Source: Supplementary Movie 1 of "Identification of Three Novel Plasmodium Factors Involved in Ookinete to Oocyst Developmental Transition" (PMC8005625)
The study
The authors disrupt three genes in the rodent malaria parasite Plasmodium berghei and test what they do while the parasite develops in the mosquito Anopheles coluzzii. The ookinete is the crescent-shaped stage that crosses the mosquito midgut wall before becoming an oocyst.

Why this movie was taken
It is the reference recording for the motility assay, against which the mutants are compared. It shows the parental line c507, with none of the three genes disrupted. Ookinetes from a 24 h in vitro culture were set in Matrigel on a glass slide at room temperature. The line constitutively expresses GFP, but the frames are a single greyscale, apparently transmitted-light view with no colour marker. There are 121 frames. Methods give one frame every 5 s for 10 min; the movie legend says 20 frames per second for 2 min, so timing is unsure. No clock or scale bar is visible.

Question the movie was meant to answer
Do ookinetes of the reference line move in Matrigel, and if so, how and how fast?

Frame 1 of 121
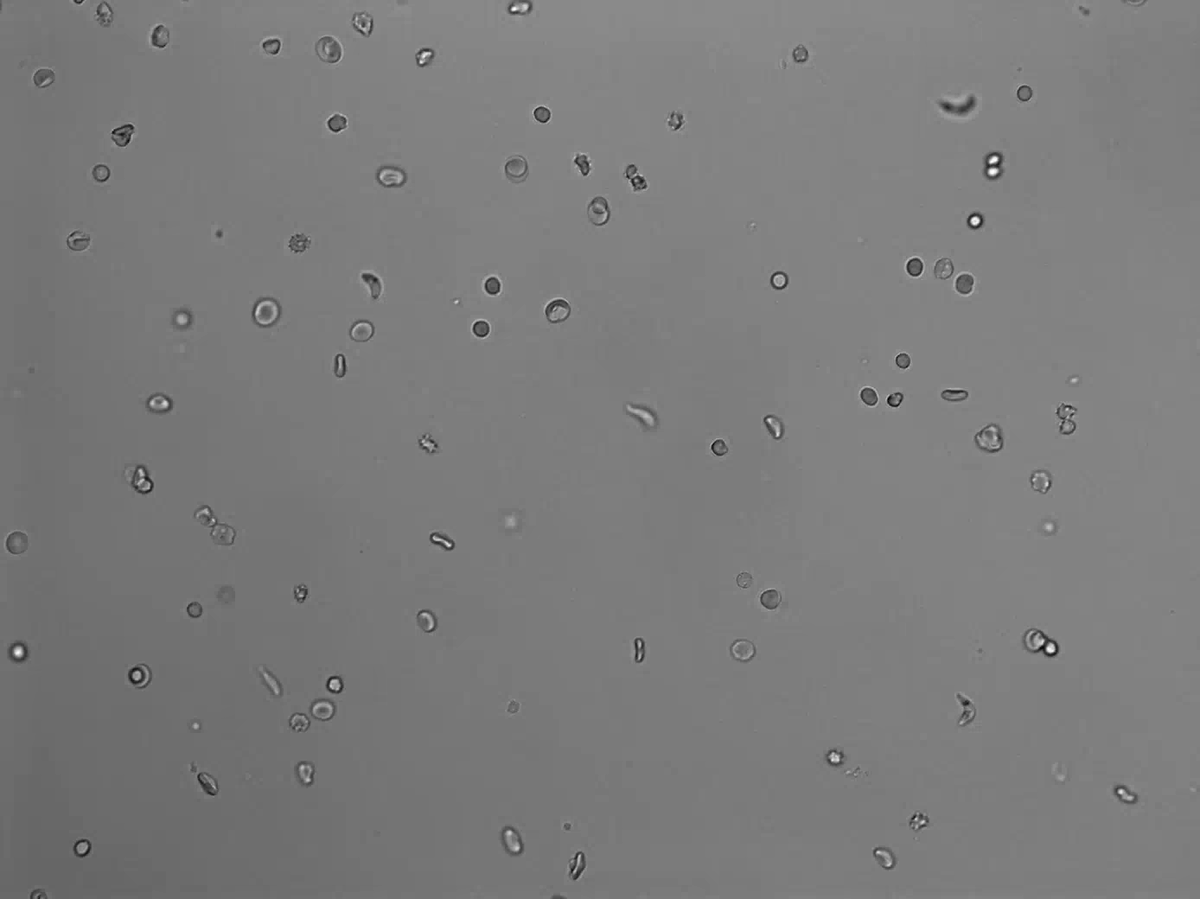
Ookinetes are polarised, banana-shaped cells that must glide out of the blood meal and across the mosquito midgut wall, and this assay asks whether those of the parental line can do so in Matrigel, a stand-in for extracellular matrix. From other work, secretory micronemes at the apical end release adhesins such as CTRP, which grip the surroundings. Myosin A, anchored in the inner membrane complex beneath the plasma membrane, drives actin filaments coupled to these adhesins rearward, so the cell advances without cilia or pseudopods. Subpellicular microtubules hold its curved, slightly twisted form, and in Matrigel wild-type ookinetes mostly follow a left-handed helix (PMC4286792).

Here five slender cells fit mature ookinetes: one near the centre with a tapered end, a pale straight one at lower left, a tapered, curved one at upper left, a sharply bent one with a dark grain at lower right, and a strongly bent one at upper right, blurred because it lies at another depth in the gel. Most other cells are probably leftover blood cells from the culture, including smooth discs and spiky, crenated erythrocytes; some rounder ones could be unfertilised gametes or zygotes that did not convert. Edge-on erythrocytes also look elongated, and a dark, faceted spindle at lower left is probably one, so shape alone is not decisive. The ookinetes are dispersed and have space to move, but one frame cannot show gliding; the passive blood cells will serve as a built-in control for drift.

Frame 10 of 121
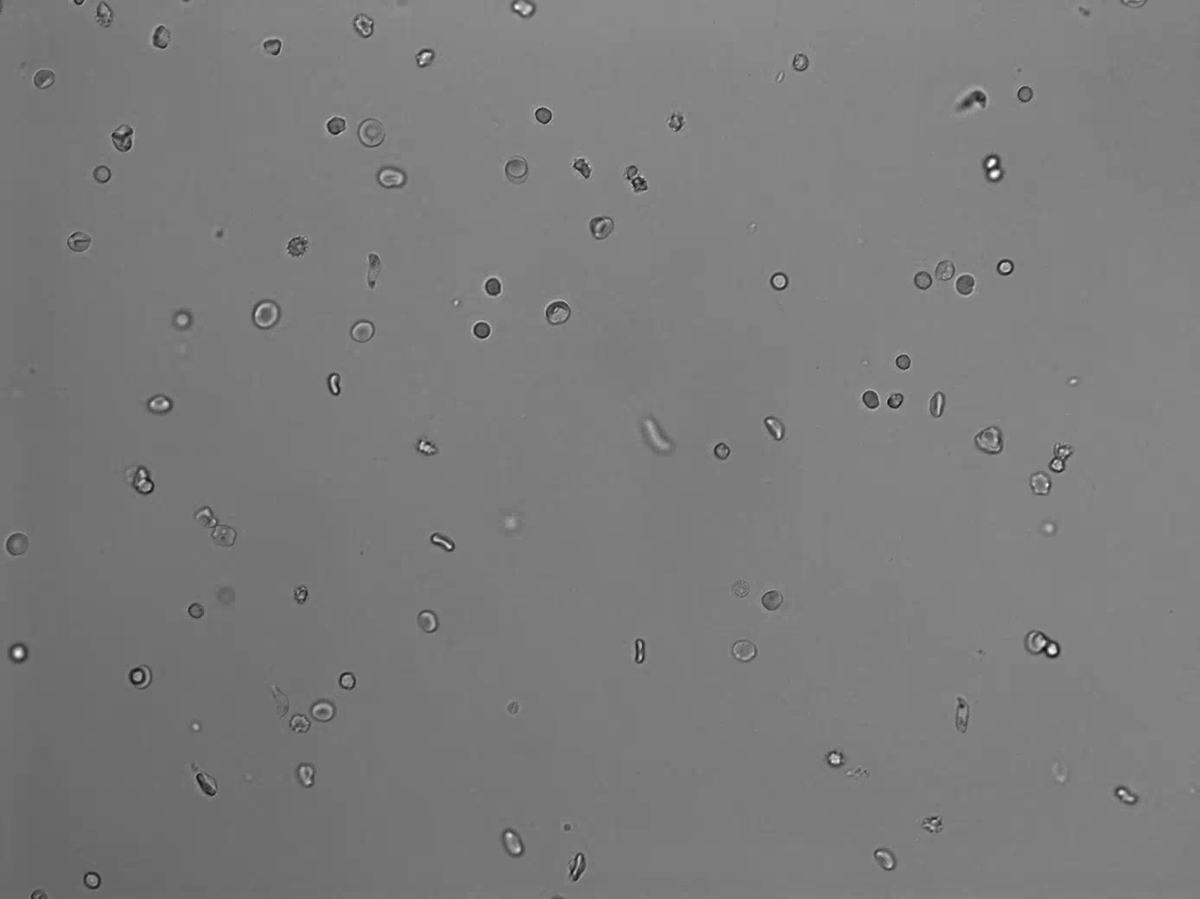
The ookinetes are gliding and rolling as they go, which fits a corkscrew driven by the actin–myosin motor. The central cell shifts steadily by roughly half its length while turning its long axis and blurring, so it is also changing depth in the gel. The pale lower-left cell advances about half a length along its long axis. The strongly bent cell at upper right advances about a third of its length while its curve flips from opening upward to opening downward, as expected if a rigid, curved body rotates about its long axis rather than crawling by bending. The tapered cell at upper left also advances about a third of a length, its curve reversing and partly returning on the way. The lower-right cell straightens from its bent profile with almost no travel.

Most blood cells stay put, ruling out whole-field drift. They are not a perfect control, though: several move, one farther than any ookinete, starting at different times while neighbours stay still. Most of these share one general direction, which suggests slow local flow in softer gel. The upper-left ookinete travels the opposite way, so that flow does not carry it. At 5 s per frame, the central cell would cover about 8 µm per minute.

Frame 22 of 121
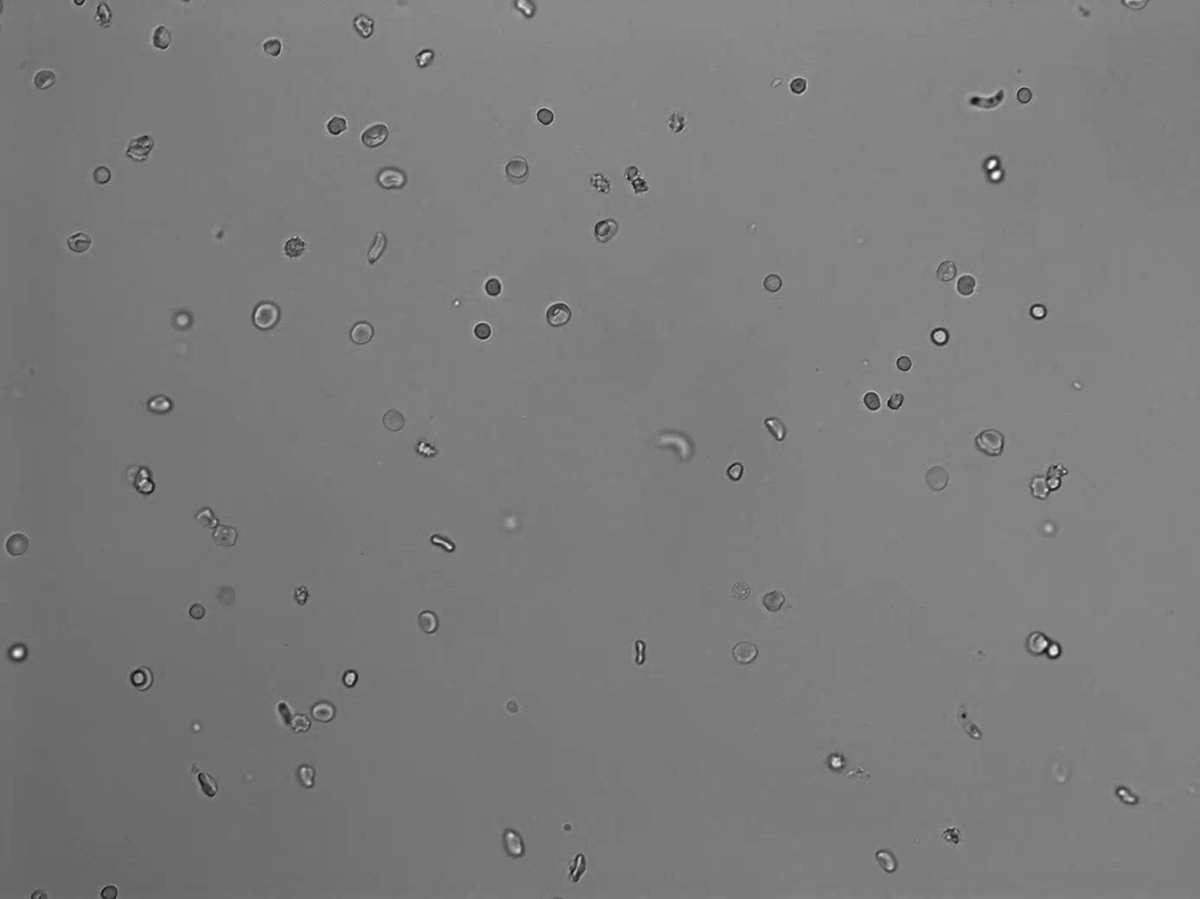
The ookinetes keep turning about their long axes, and three now do so clearly enough to support the rigid corkscrew model. The bent cell at upper right passes from arched through nearly straight to opening upward again, restoring its frame 1 orientation. That is one full turn in about 22 frames, or 1.8 min if the 5 s interval is right, close to the 1.6 ± 0.4 min helical period of wild-type ookinetes in Matrigel (PMC4286792), and the cell has moved over half its length during the turn. The central cell likewise reverses its curve via a straight profile and advances about half a length. The lower-right one bows the opposite way and then straightens, with little travel. The tapered cell at upper left moves about half a length while its curve reverses and returns. The lower-left ookinete darkens and shortens, so it is tipping through the gel's depth, and its modest sideways travel understates its path; the faceted dark spindle beyond it stays put and is probably an erythrocyte.

Several blood cells still travel farther than the ookinetes. Two round cells near the right stop midway, while two edge-on discs tumble to face-on as they move, showing they are erythrocytes. All the clear movers head the same general way but start and stop individually, as expected of slow flow through unevenly set gel.

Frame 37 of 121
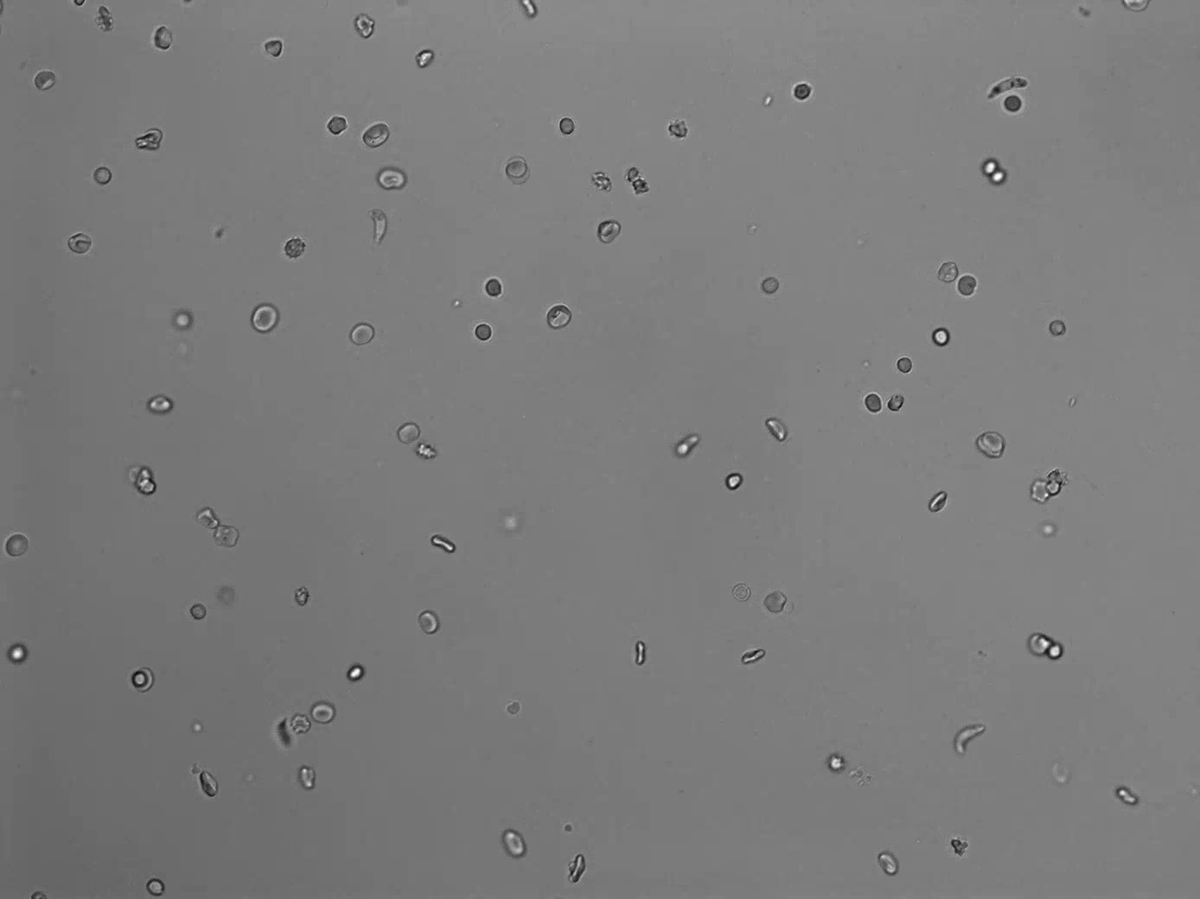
The ookinete at upper right repeats its corkscrew and is now gliding slightly faster than before. It advances over half its length while its long axis tilts upward and its curve flips again through a straight profile, so rotation and forward travel remain coupled. A round cell beside it begins to shift the opposite way as the ookinete's leading end reaches it. The ookinete is probably pushing the cell or the matrix around it aside, though similar erythrocytes elsewhere move without an obvious partner.

The central ookinete foreshortens to a compact spot, then lengthens along a new axis and sharpens, so it has pivoted through the gel's depth with little net travel. At lower right, the ookinete shortens toward end-on, then swings round into a clear crescent about a third of a length farther on. The tapered cell at upper left again advances about half a length, and the dark, blurred ookinete at lower left moves nearly as far while turning.

If frames are 5 s apart and ookinetes are 10–12 µm long, the fastest make roughly 5 µm per minute. Two face-on erythrocytes tip edge-on, so rotation alone is not proof of motility.

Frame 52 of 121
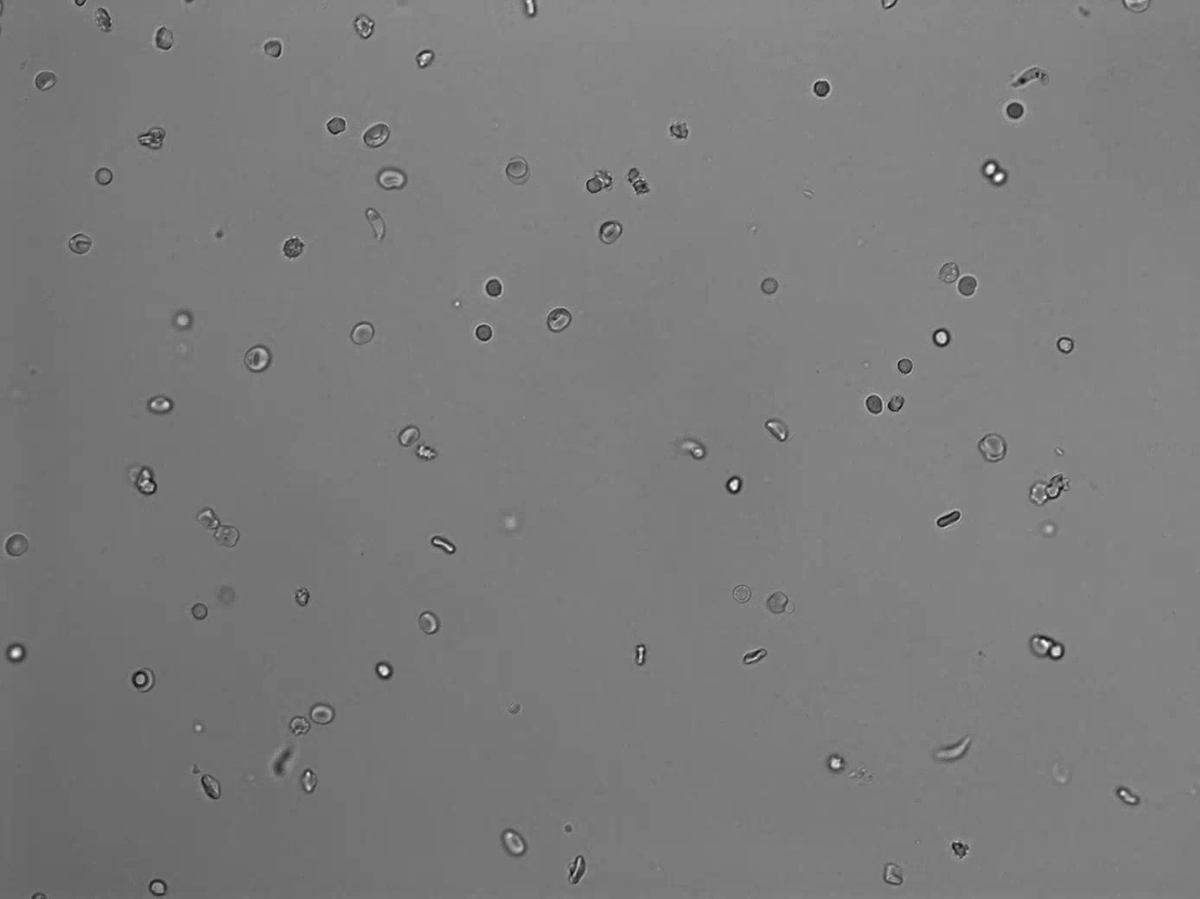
The ookinetes keep gliding as rigid corkscrews, and two more phases of the turn are now visible. The lower-right one straightens, then curves the opposite way while travelling about half a length, coupling rotation to advance. The upper-right one flips its curve and back as it glides away from the erythrocyte it was passing.

The central ookinete opens from its compact, end-on profile into an arch, then shortens again with the opposite end now most foreshortened. It has probably slid along its own curve through the gel's depth, so a flat projection underestimates its path. The tapered upper-left cell turns through a full cycle, one clear crescent after the other, in about 12 frames, or 1 min at 5 s per frame, but barely advances.

The dark lower-left ookinete moves more than half a length along its axis, past the crenated erythrocyte it had been touching.

Erythrocytes still move, one until it meets a crenated cell and stops. Most head the same general way as before while neighbours stay still, so the flow is probably slow and patchy, with stretches of firmer gel that hold cells in place.

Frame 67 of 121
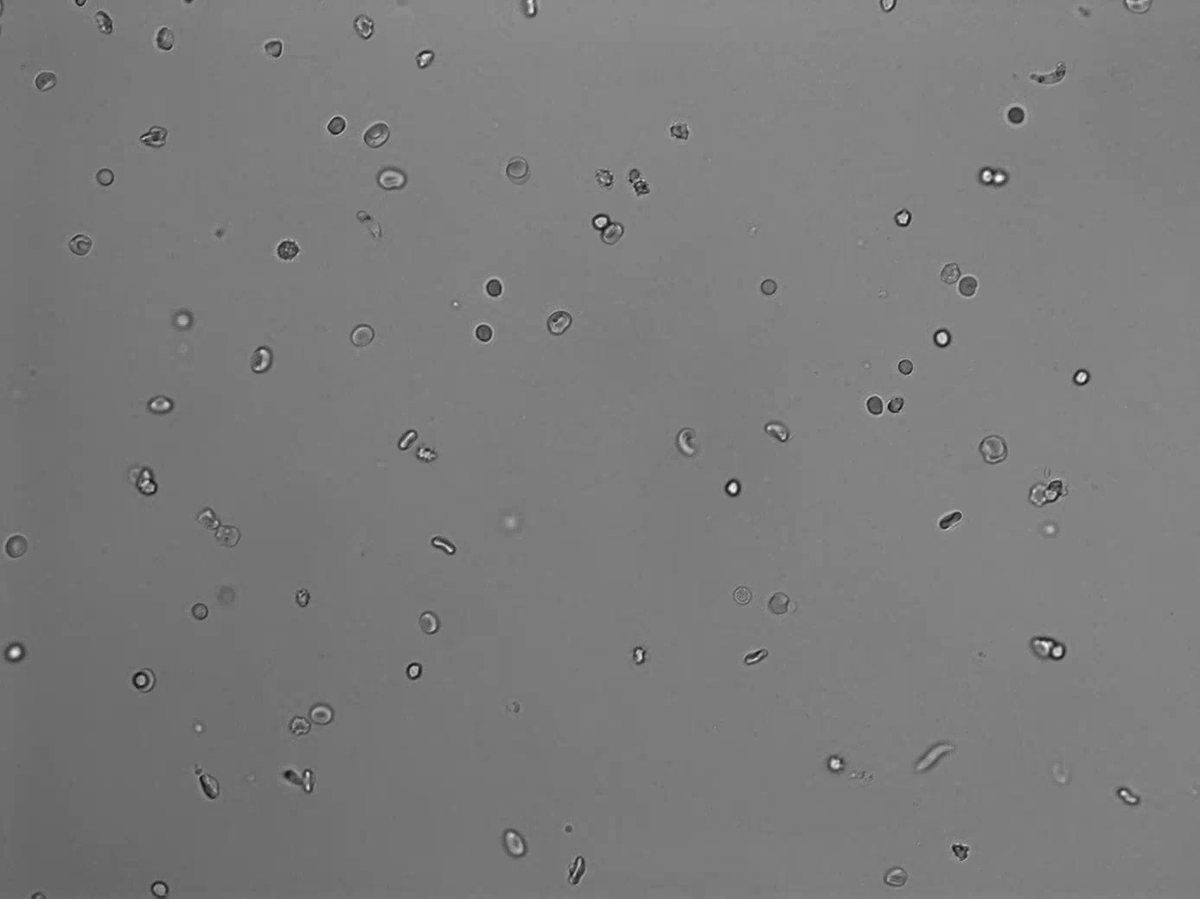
The ookinetes remain motile, but how far each one gets still depends on how its turning is coupled to advance. The central cell shrinks to an end-on spot for the second time, then reopens as a crescent on a new axis almost where it began. It is probably tracing a tight loop through the gel's depth, with the motor active but little net travel.

The upper-right and lower-right ookinetes each advance about half a length while their curvature reverses through a straight profile, repeating the corkscrew. The lower-right cell ends slightly S-shaped, so it may flex a little or be twisted, and is perhaps not perfectly rigid. The dark lower-left cell glides into focus beside an edge-on erythrocyte, while the tapered upper-left cell mainly turns.

One small round cell covers several ookinete lengths on a bent path, slowly and then faster; another stops against an erythrocyte. Such speed without an elongated body suggests passive transport, perhaps in loose gel, so net distance alone is a poor readout of gliding.

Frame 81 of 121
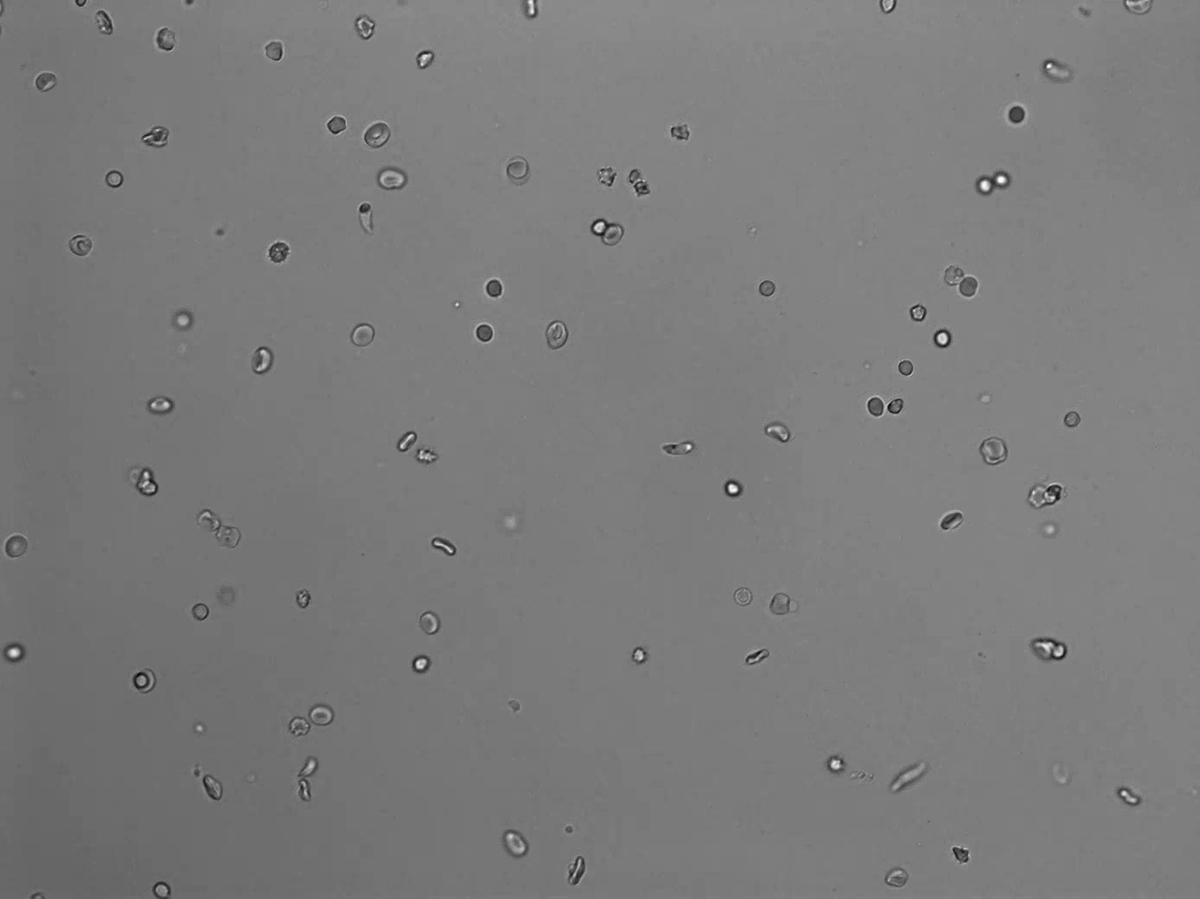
The ookinetes are still motile, but rotation again yields travel across the field in some cells and little in others. The central cell collapses end-on for a third time and reopens along a new, sideways axis close to its starting place, strengthening the case for a tight loop through the gel's depth. The upper-right cell, lately a productive glider, shortens to a bright stub, swings its axis over and blurs with little net progress. It has probably turned its path out of the focal plane, so its lack of sideways travel need not mean that it stopped gliding. The lower-right ookinete, meanwhile, continues well over half a length along its axis and loses its S-shape, which favours a changing view of a curved, perhaps twisted body over lasting deformation. The upper-left cell keeps reversing its curve with only a small advance.

The dark lower-left cell slides past its neighbouring erythrocyte, which shifts the opposite way and looks bent. This fits local pushing, though tumbling and the background flow could contribute. A crenated erythrocyte moves about two ookinete lengths, fast then slower, while a nearby speck takes a broadly similar course, supporting localised passive flow.

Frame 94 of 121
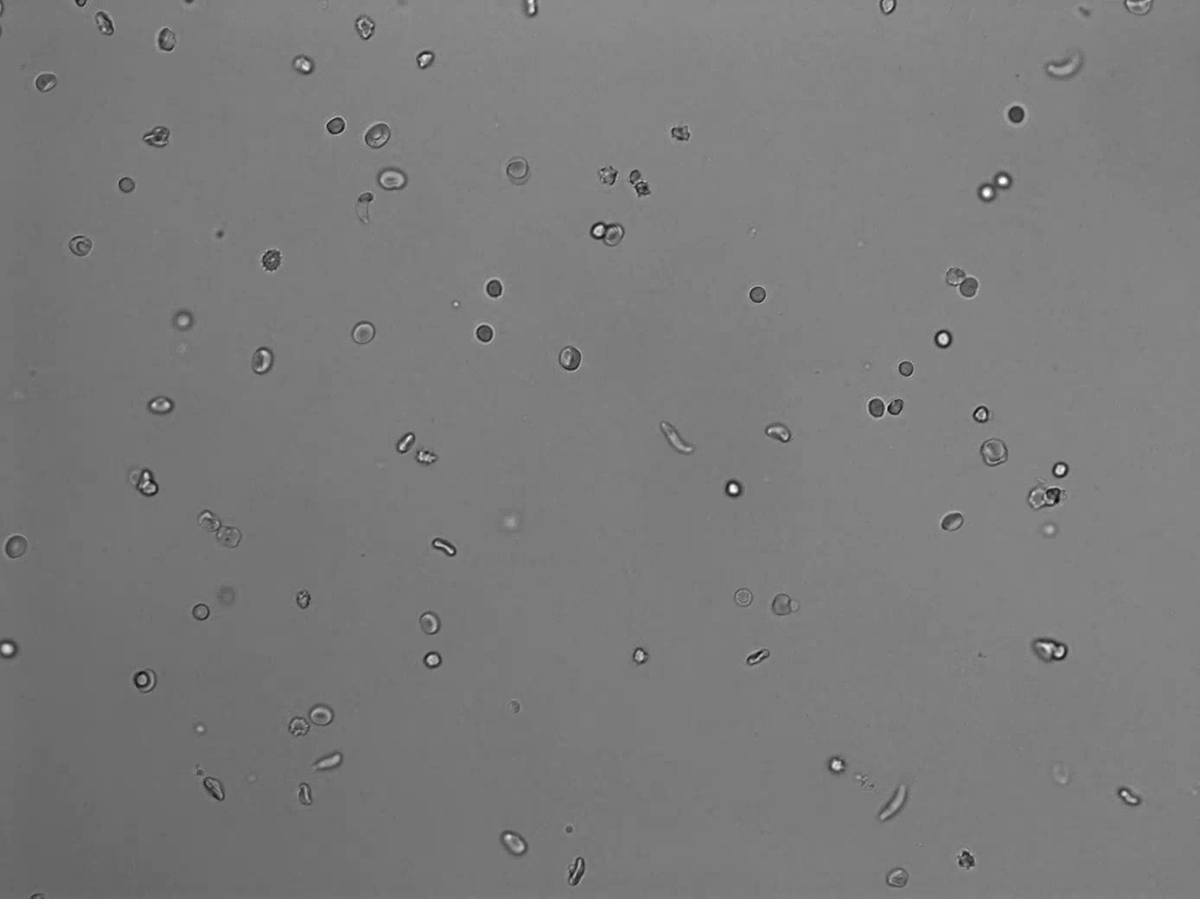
The ookinetes keep up motor-driven gliding, and the two that had seemed to stall were turned on end, not inactive. The central cell unfolds from a short profile into a full-length, sharp crescent: one end barely moves while the other swings upward, so it has pivoted into the focal plane with little net travel, continuing its tight loop. The upper-right cell likewise reopens from a blurred stub into an upward-opening crescent.

The lower-right ookinete remains the steadiest traveller. It advances about two-thirds of a length while its axis steepens and its straight profile curves, roughly 6–7 µm per minute if frames are 5 s apart and the cell is 10–12 µm long. The lower-left cell swings away from its erythrocyte neighbour, then nearly halts in the plane of view, so its progress is uneven.

A crenated erythrocyte travels about two and a half ookinete lengths past a round cell that stays put. They probably lie at different depths, or the gel holds one and not the other, which suits patchy passive flow.

